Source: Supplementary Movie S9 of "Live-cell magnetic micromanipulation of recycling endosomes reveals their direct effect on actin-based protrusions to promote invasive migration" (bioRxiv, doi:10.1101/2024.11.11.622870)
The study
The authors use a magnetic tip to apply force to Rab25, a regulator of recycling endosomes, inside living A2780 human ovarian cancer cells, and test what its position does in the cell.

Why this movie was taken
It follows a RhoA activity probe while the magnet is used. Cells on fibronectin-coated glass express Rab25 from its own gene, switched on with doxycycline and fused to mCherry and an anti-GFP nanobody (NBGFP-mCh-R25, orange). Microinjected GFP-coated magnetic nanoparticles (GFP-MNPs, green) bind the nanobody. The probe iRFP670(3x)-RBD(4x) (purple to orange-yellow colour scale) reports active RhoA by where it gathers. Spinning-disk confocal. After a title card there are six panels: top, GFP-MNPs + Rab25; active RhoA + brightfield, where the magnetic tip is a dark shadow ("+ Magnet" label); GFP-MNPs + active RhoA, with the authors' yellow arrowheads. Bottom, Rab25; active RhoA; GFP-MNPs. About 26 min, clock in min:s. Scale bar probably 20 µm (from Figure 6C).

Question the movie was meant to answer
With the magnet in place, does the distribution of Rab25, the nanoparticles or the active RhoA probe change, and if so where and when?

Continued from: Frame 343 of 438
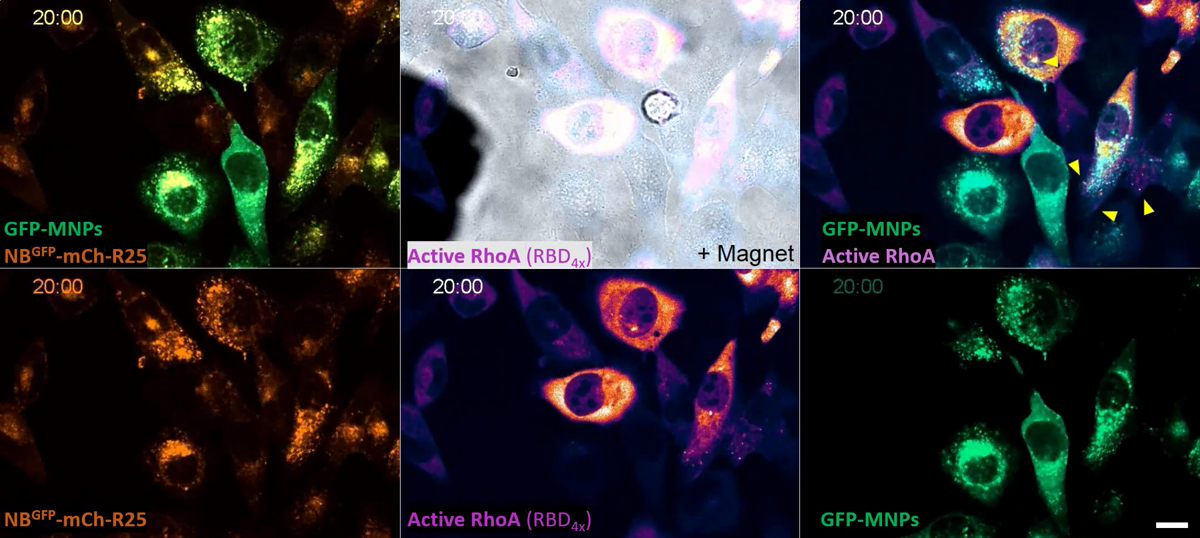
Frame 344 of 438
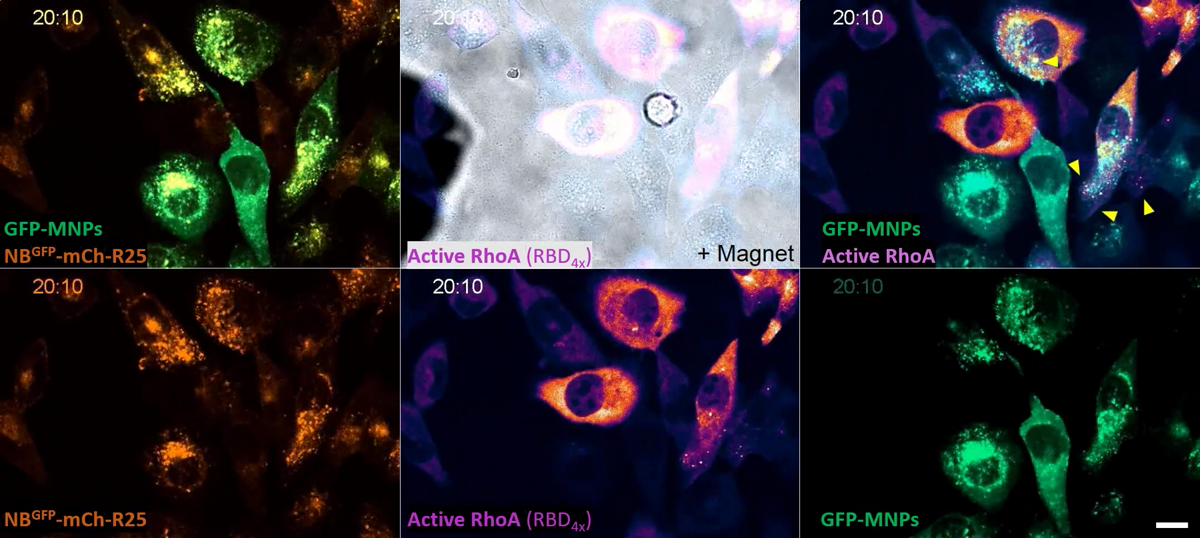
The tip moves after its long hold, and the Rab25 and RhoA patterns change at once in nearly every cell, but this is probably a shift in focal plane rather than a response to force. The tip's shadow changes outline and draws back by about a quarter of a cell width, roughly 13 µm, which should lower the force or redirect it.

Within the same 10 s, the upper round cell's thin lower spike fades, the spindle-shaped cell's flat neighbour loses about a quarter of its probe, more particle signal appears in the large round cell, and fine texture appears across the nucleus of the cell with diffuse particles. Thin structures dimming while nuclear-level material sharpens suggests an optical slice higher in the cells, farther from the substrate. Vesicle transport would not act on all cells so abruptly.

Particles and Rab25 still coincide in the large round and spindle-shaped cells. The spindle-shaped cell's lower probe puncta look more distinct, but newly sampled membranes could explain that without new RhoA-GTP. For the same reason, any change in the upper cell's probe spot cannot be read as RhoA switching on or off.

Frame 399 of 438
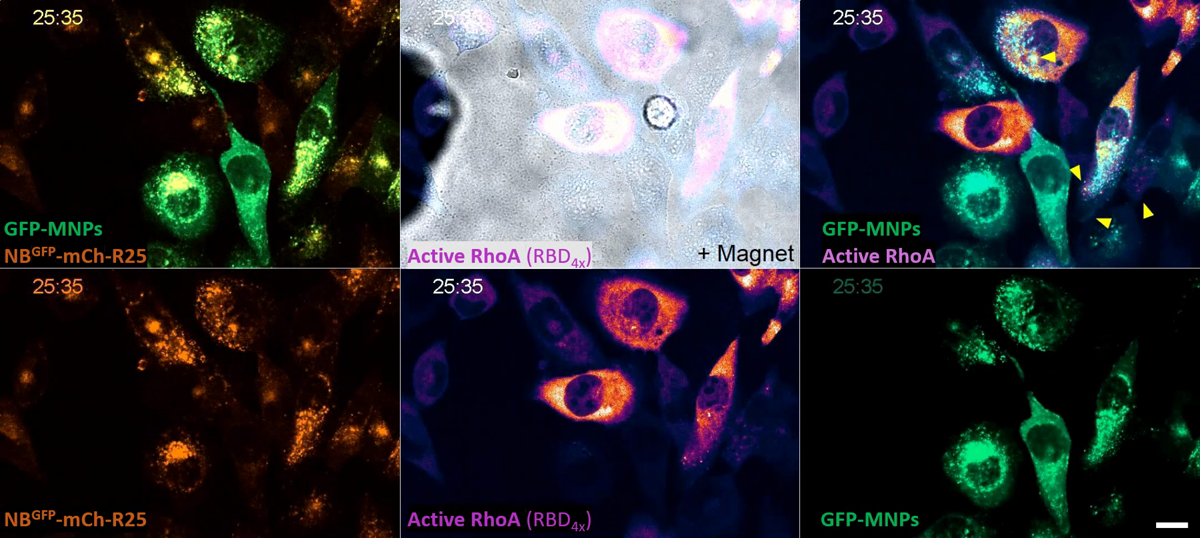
Rab25 membranes end the movie gathered near the nuclei, most sharply at two places where the Rho probe also lies, while outlying probe puncta disappear. In the upper round cell, Rab25 and particles grow steadily more concentrated at the probe spot beside the nucleus, though the probe spot does not brighten. In the elongated cell next to it, the compact Rab25 spot keeps its place while particles and probe there rise a little further. Both fit membrane traffic converging on a recycling compartment near the centrosome, with continued upward focus drift as the alternative.

The tip draws back further only until about 23:00, then mainly changes outline. Rab25 in the large round cell tightens beside the nucleus, and in the spindle-shaped cell it keeps filling the narrowed lower part. Nothing recoils, so position probably depends mainly on motors and tethers.

The spindle-shaped cell's puncta fall from about six to three, and the dim neighbour's vanish. Falling force could reduce local Rho-GTP, but the neighbour carries almost no particles, so bleaching and focus are likelier. The upper cell keeps a clear probe-free hole beside its nucleus, probably a vacuole. The clock stops at 25:35, so later stillness is a held image. Rab25 and particles travel together, but this movie alone does not show that pulling them relocates active RhoA.

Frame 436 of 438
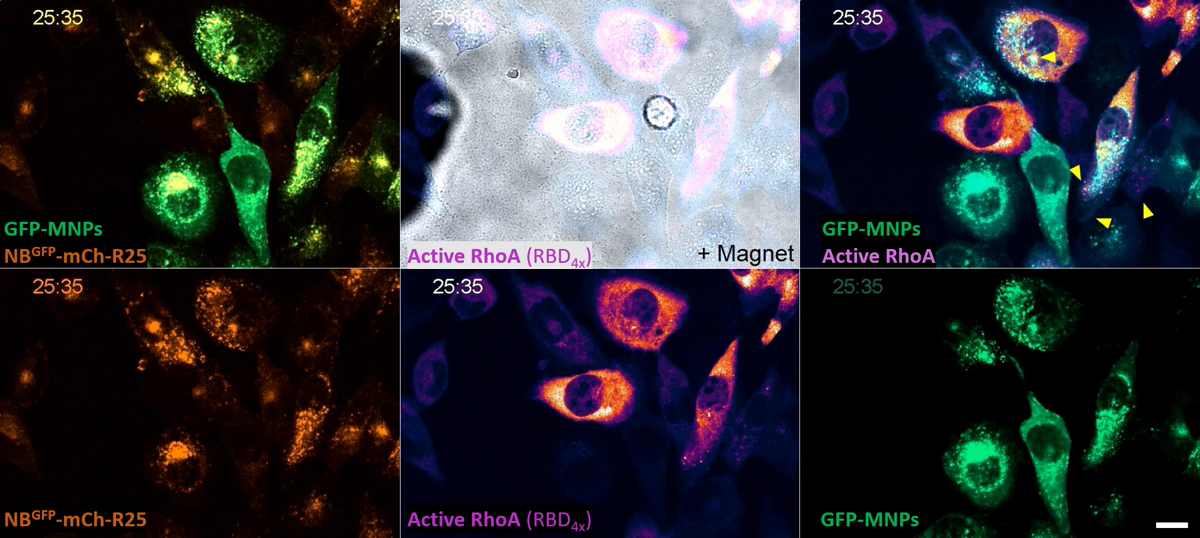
The system does not change over this interval: the clock stays at 25:35 and every cell, Rab25 cluster and probe spot is identical because the last image is held. This stillness therefore says nothing about endosome stability, RhoA turnover or recovery after the tip's withdrawal.

The held image shows clearly where the two pathways meet. In the elongated, weakly probe-expressing cell beside the upper round cell, the probe spot sits at the compact Rab25 cluster that formed during the movie, at about twice the surrounding probe level, and particles share it. Probe is also mildly raised where Rab25 and particles gather toward that cell's lower end. The large round cell expresses very little probe, but its faint signal is also highest over its dense Rab25 cluster, as it was before the magnet. This fits active Rho on or near Rab25 membranes, although crowded membrane, thicker cytoplasm or probe aggregates could add signal.

Similar compact Rab25 spots lie near the nucleus in cells without evident particles, so the magnet is not needed to form them. The movie thus supports proximity better than it supports force-driven RhoA activation, which would need a no-magnet or particle-free comparison.

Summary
Rab25 marks recycling endosomes, and its nanobody couples them to magnetic particles. The test is whether pulling these membranes moves Rho-GTP, which the RBD probe binds. At 00:00, Rab25 and particles share perinuclear clusters, and the upper round and spindle-shaped cells already contain probe spots. The tip is present at 00:10, advances slightly, draws back by 03:30, then advances about 30 µm and holds from about 10:25 to 20:00. Neither Rab25 nor particles move clearly toward it. The upper round cell retracts its lower end and the spindle-shaped cell narrows. Diffuse probe fades throughout. Probe puncta increase in the spindle-shaped cell's dim neighbour, which has almost no particles, but show no lasting increase in the spindle-shaped cell. In the elongated cell, a compact Rab25 spot emerges from about 03:30, gathers particles by about 09:45 and gains probe from about 15:35. Rab25's haze drops after 11:30 by a uniform intensity offset, and a probable focus shift follows 20:00. By 25:35 the tip has partly withdrawn, outlying probe puncta have faded, and Rab25 and particles have concentrated at the upper cell's probe spot. Motors and tethers probably hold the clusters.

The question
The movie answers this partly. Rab25 and particles redistribute together, but slowly and toward juxtanuclear sites or with cell shape, not toward the tip: in the upper round cell their tip-facing share was already high at baseline and does not grow (frames 199 to 343), and the large round cell's cluster stays on one flank. Probe puncta in the spindle-shaped cell number about eight at 00:10 and about six at 09:45 to 20:00 (frames 200, 269 and 343). The neighbour's rise from one or two to about five by 09:45, then vanish by 25:35, beginning when the tip is farthest away. The best support for the authors' conclusion is the elongated cell, where probe gathers after Rab25 (frames 269, 311, 338 and 398), and the large round cell, whose faint probe is highest over its Rab25. This shows proximity, not force-driven activation. Focus drift, bleaching and the lack of a no-magnet control limit it. In the authors' companion movie S10, with membrane-free Rab25, juxtanuclear probe spots also strengthen, so such spots alone do not require pulled Rab25 membranes. FMNL1 is not imaged.

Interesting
1. The elongated cell's Rab25 spot precedes its probe spot by about ten minutes. This may be a recycling compartment near the centrosome that recruits Rho activators, or membranes coming into focus above the nucleus; compact Rab25 spots also appear in cells without particles. Confidence in the order is moderate, in the cause low. Test with z-stacks, a centrosome marker, a non-binding RBD mutant and nocodazole.

2. The probe may report RhoB as well as RhoA. Rhotekin-type domains bind RhoA, RhoB and RhoC [PMC8445605], and RhoB resides on endosomes [PMC5852563]. This movie cannot separate them. Test by knocking down each Rho in turn and scoring probe at Rab25 spots.

3. The spindle-shaped cell narrows by about a third between 00:10 and 20:00 while its diffuse probe fades. RhoA-driven contraction, edge retraction or ordinary migration could explain this. Confidence in narrowing is moderate, in the cause low. Test with ROCK or formin inhibition, with and without the magnet.

4. The cell with weak Rab25 keeps largely diffuse particles throughout, suggesting that too little Rab25 limits capture. Confidence is moderate, since injected dose also varies. Test by titrating doxycycline and measuring Rab25, particle dose and punctate fraction in each cell.

